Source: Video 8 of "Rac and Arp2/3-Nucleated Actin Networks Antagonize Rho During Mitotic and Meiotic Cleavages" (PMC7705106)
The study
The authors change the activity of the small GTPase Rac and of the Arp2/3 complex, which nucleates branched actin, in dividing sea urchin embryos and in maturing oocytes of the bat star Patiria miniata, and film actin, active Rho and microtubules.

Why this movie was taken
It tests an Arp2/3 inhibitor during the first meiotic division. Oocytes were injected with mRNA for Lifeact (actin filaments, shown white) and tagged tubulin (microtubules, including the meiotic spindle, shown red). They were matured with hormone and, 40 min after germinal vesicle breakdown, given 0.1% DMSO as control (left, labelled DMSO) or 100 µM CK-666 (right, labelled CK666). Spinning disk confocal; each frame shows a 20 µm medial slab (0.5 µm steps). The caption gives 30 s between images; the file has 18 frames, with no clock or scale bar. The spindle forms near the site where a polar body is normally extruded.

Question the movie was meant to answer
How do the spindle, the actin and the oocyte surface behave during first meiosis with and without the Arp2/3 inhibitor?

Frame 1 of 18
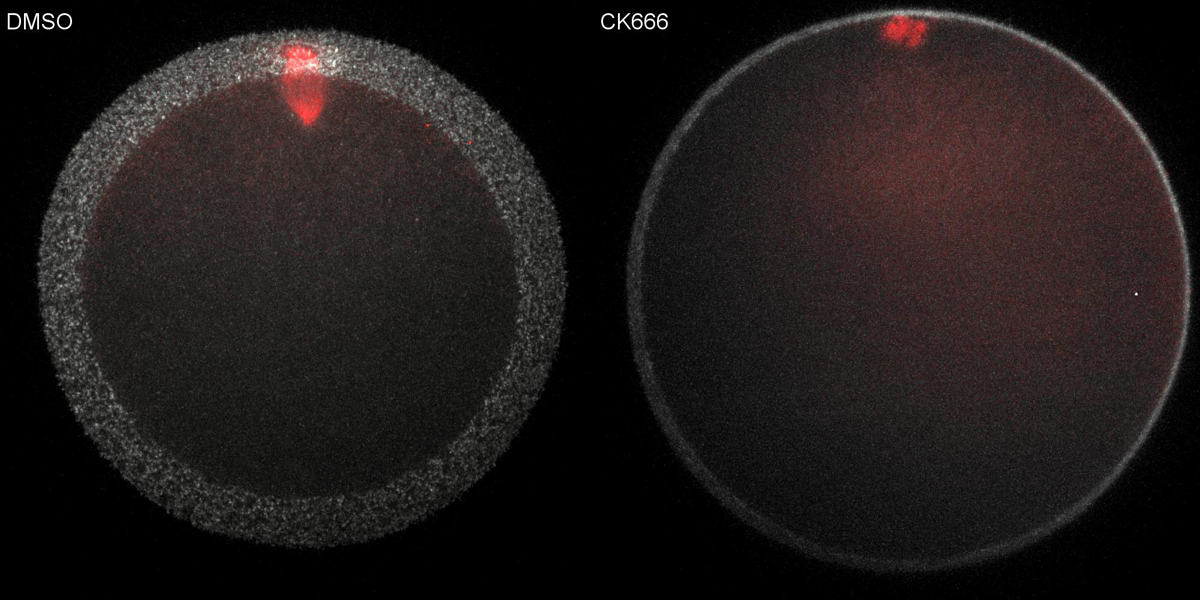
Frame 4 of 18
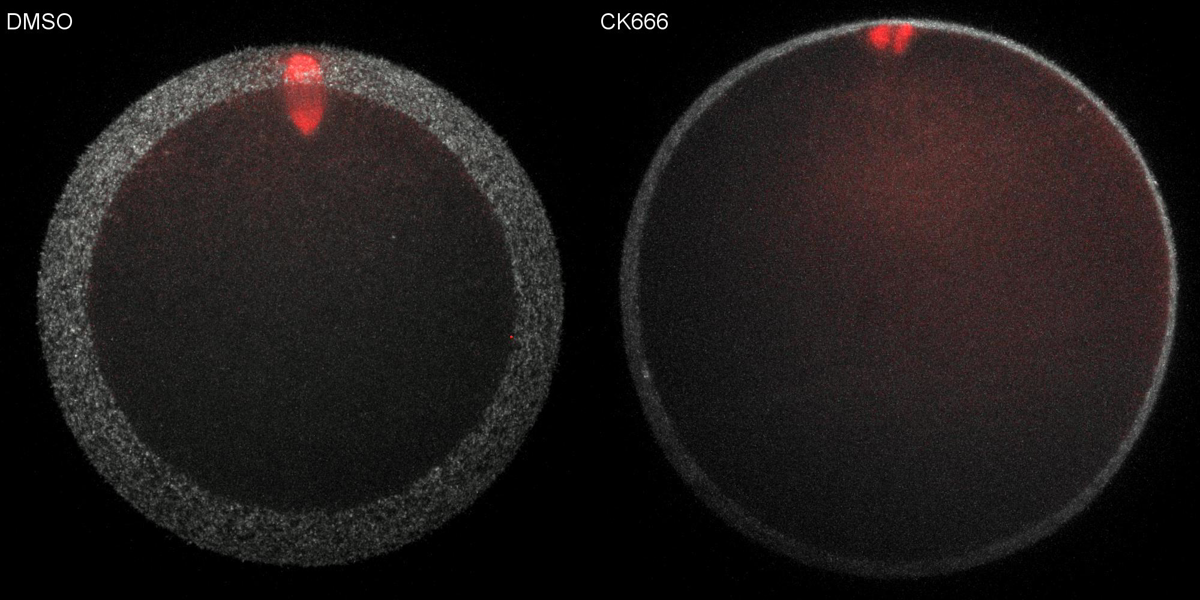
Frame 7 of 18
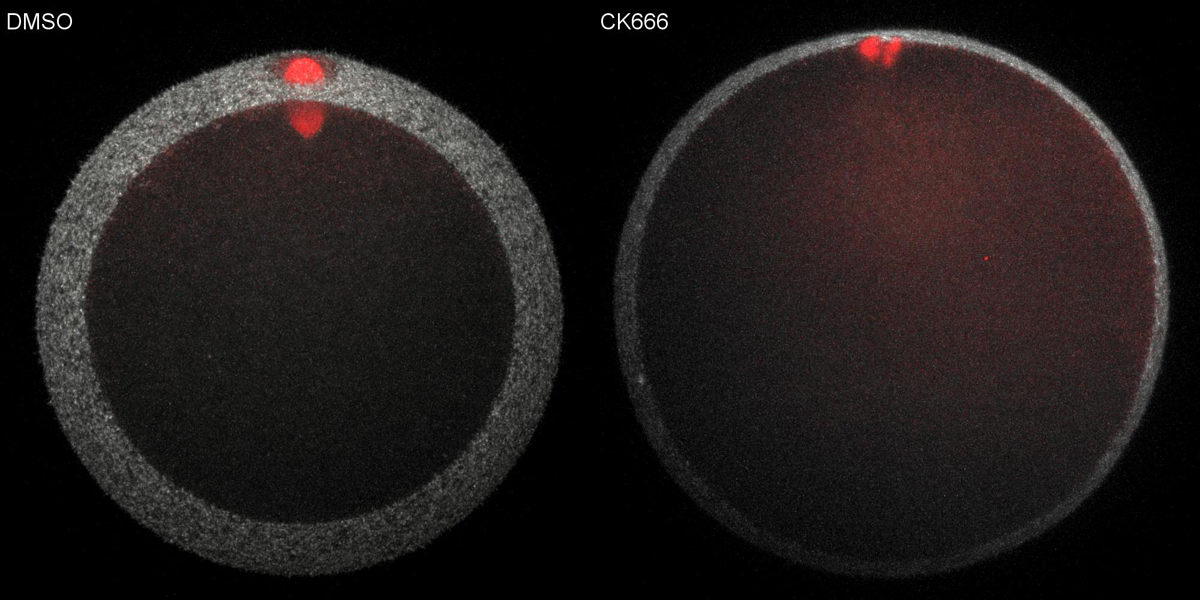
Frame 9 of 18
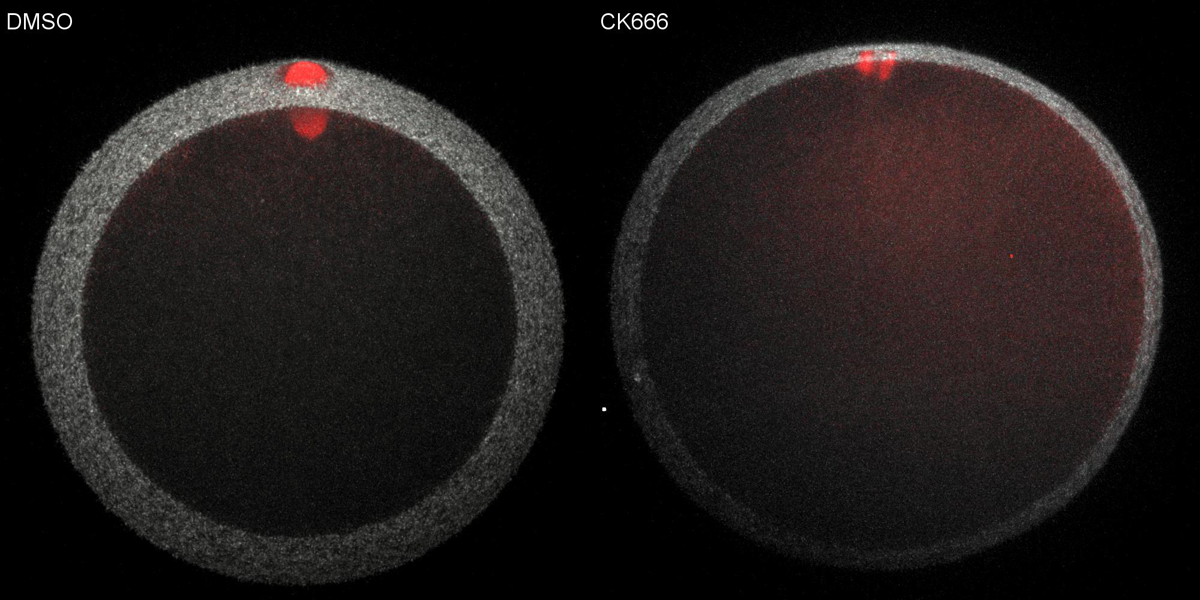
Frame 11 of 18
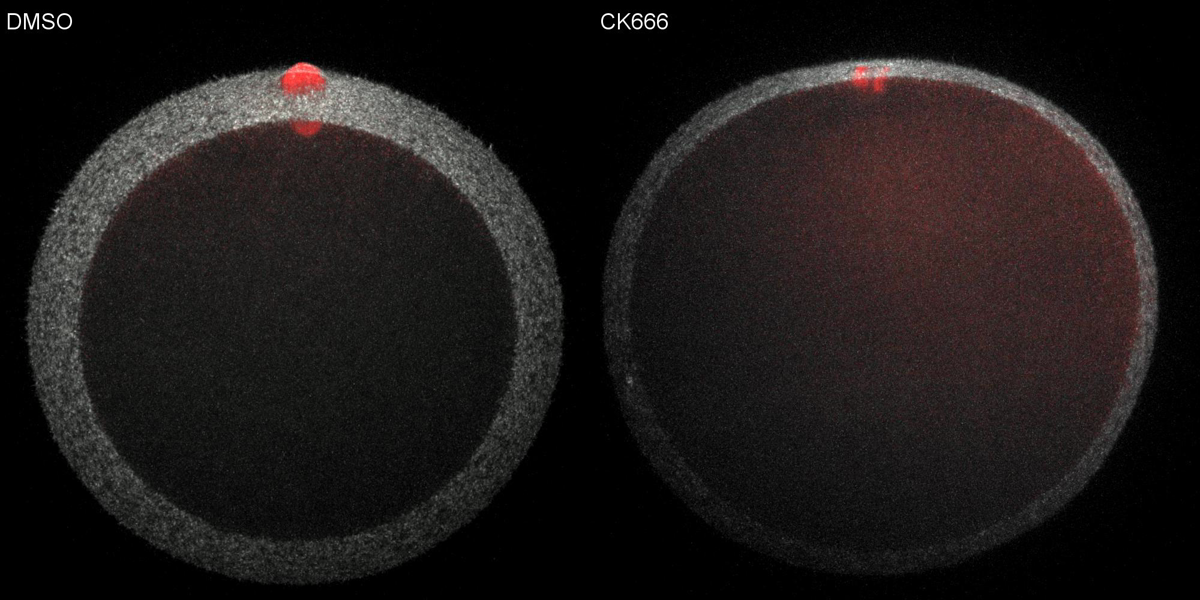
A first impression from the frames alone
Each lobe of the apparently flat spindle seems to clear its own patch of cortical actin, but neither patch bulges. Seen: two tubulin lobes lie side by side under the cortex with a dark cleft between them. Around frames 8-9 two small Lifeact-poor spots sit over them, then fade. The control clears one larger window over its single docked pole at about frames 5-8. Known: the outer pole normally specifies the extrusion site. Inference: local actin clearing may be pole-driven and not require Arp2/3, while extrusion needs more, such as one pole seated end-on or a window above a minimum size. It is also odd that two adjacent cleared sites produce no bulge at all. The windows are small and a bright tubulin overlay could mask Lifeact.

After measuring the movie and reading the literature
One clear, one faint actin-poor patch over spindle
In one sea star oocyte given an Arp2/3 inhibitor, a spindle that seems to lie flat under the surface sits below one clear and one barely detectable gap in surface actin, much smaller than the single gap in the control, and no polar body bulges out.

The evidence is one oocyte. The tests that would settle cause (3D Lifeact, pole and chromosome markers, more docked CK-666 oocytes, flat spindles with active Arp2/3) cannot be run from these files.

Before a starfish oocyte extrudes a polar body, actin falls at the top of the animal pole and rises around it. That is stated for another starfish species and seen by eye in 3 of 3 docked controls in the other movies and in this movie's control (one of these shows Rho, not actin). Does an oocyte with Arp2/3 inhibited and two tubulin lobes under its surface make two such gaps?

I read actin from the green channel, where strong tubulin signal does not lower intensity. The left gap is real: Lifeact falls to about 0.64 of neighbouring cortex in frames 8-10 over the tracked left lobe, deeper than anywhere in the control stretches of that cortex, and it lasts until about frame 12. The right gap is marginal: 0.81 in frame 8, 0.84 in frame 9, ordinary texture by frame 10, and slightly offset from its lobe. In frames 4-5 the cortex is thinner over the whole spindle, cleft included, but in frame 7 only over the left lobe. This looks more like one lopsided thin zone than two independent windows. The projected band widens sharply by frame 8, so onset cannot be timed.

No bulge forms: the outline deviates by under 1 px in frames 4-17, while the control rises over 5 px. The paper already reports this: 8 of 10 docked CK-666 oocytes made no protrusion and 2 a shallow, transient one, and bulging fails even with the spindle just below the membrane. So gaps without a bulge have an ordinary answer, and a minimum window size or end-on pole is not required, though not excluded.

The best explanation is weakened ordinary clearing over a spindle that never turned upright, as the Figure 4 legend says. The main rival is mechanical displacement of actin by half-spindles pressed into a thin cortex; a projection cannot separate them. That the lobes are poles, and that clearing is independent of Arp2/3, is inferred.

None of five other movies tests the pairing. The nearest, a Rho-probe movie with activated Rac and CK-666, shows no two discrete Rho-poor spots by eye, which does not help the paired reading. Two undocked spindles show no gap by eye. The text read and Figures 4, 5 and S2 do not mention or plot the gaps.

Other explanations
1) Steric exclusion or indentation (about 25%): half-spindles pressed into a thin projected cortex displace Lifeact with no clearing signal. For: the dip is small, follows the lobe and stays above cytoplasm level. Against: actin lies on both its inner and outer sides, and lower parts of the lobes cross the band without a matching dip. Untested; needs a 3D stack.
2) Only the left clearing is real and the right dip is cortical texture (about 45%, compatible with the best explanation or rival 1). For: 0.8-6.5% of control columns are as low in frames 8-9 and 57% in frame 10. Against: it is near the right lobe, and the cortex is thinned over that lobe at frame 4.
3) One clearing split by actin gathering at the spindle midzone, like an abortive furrow (about 30%, a variant of the best explanation). For: thinning at frames 4-6 covers the cleft, and a bright speck appears there in frames 6-7; Rho is bright between the lobes in S12. Against: one small speck in one cell.
4) Red overlay, compression or bleaching (under 5%): excluded for the left window, as strong red elsewhere does not lower green and the dip is local.
5) Change of imaged depth: the band widens from about 6 to 16 px between frames 6 and 8. This explains why windows become visible at frame 8, so onset cannot be timed, but not their local position.

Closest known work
Nearest opened: PMC3832532 (passages): starfish Asterina pectinifera; states from earlier work that actin filaments fall at the top of the animal pole and rise at the base before bulging, and measures a tension drop there. Same: local actin loss over the site. Differs: normal oocytes, one site, no Arp2/3 inhibition in the passages read. Left as new: a small actin dip over a docked, unrotated spindle in one CK-666 oocyte; the second dip is not established.
PMC7705106 (source, opened): same oocyte; docked, unrotated spindle with no bulge; actin windows not mentioned.
PMC12542822 (opened, passages): starfish Mos-MAPK and spindle architecture; nothing on actin windows in the passages found.
PMC8448345 (abstract only): mouse spindle parallel to the cortex, RhoA/Cdc42 forces in rotation; similar geometry, different actin system.
PMC8490981 (abstract only): Aurora B-linked actin clearance at both poles of mitotic cells; similar two-pole clearing.
PMC7401816 (abstract only): dynein-dependent removal of polar cortical myosin II in C. elegans.
PMC3072972 (abstract only): Arp2/3 in mouse oocyte division; actin cap.

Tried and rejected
Red overlay masking actin: rejected for green. Searching the band for dips without lobe positions: the left stands out in frames 7-11 and is not unusual after frame 12 (at frame 13 the lowest dip elsewhere is 0.66 v 0.77); the right never exceeds the lowest dip elsewhere. Averaging frames 8-10 in lobe coordinates strengthens the left (z -7.2) but weakens the right (z -2.4). Small bulge over the lobes: none in frames 4-17. The slit-shaped filter scores the larger control window weakly (best z -5.4), although that window is obvious by eye, so the two conditions are compared by eye and not by z. The thickness run stopped with an error after frame 12; values printed before that were used. Paired Rho-poor spots in S12: none discrete by eye.

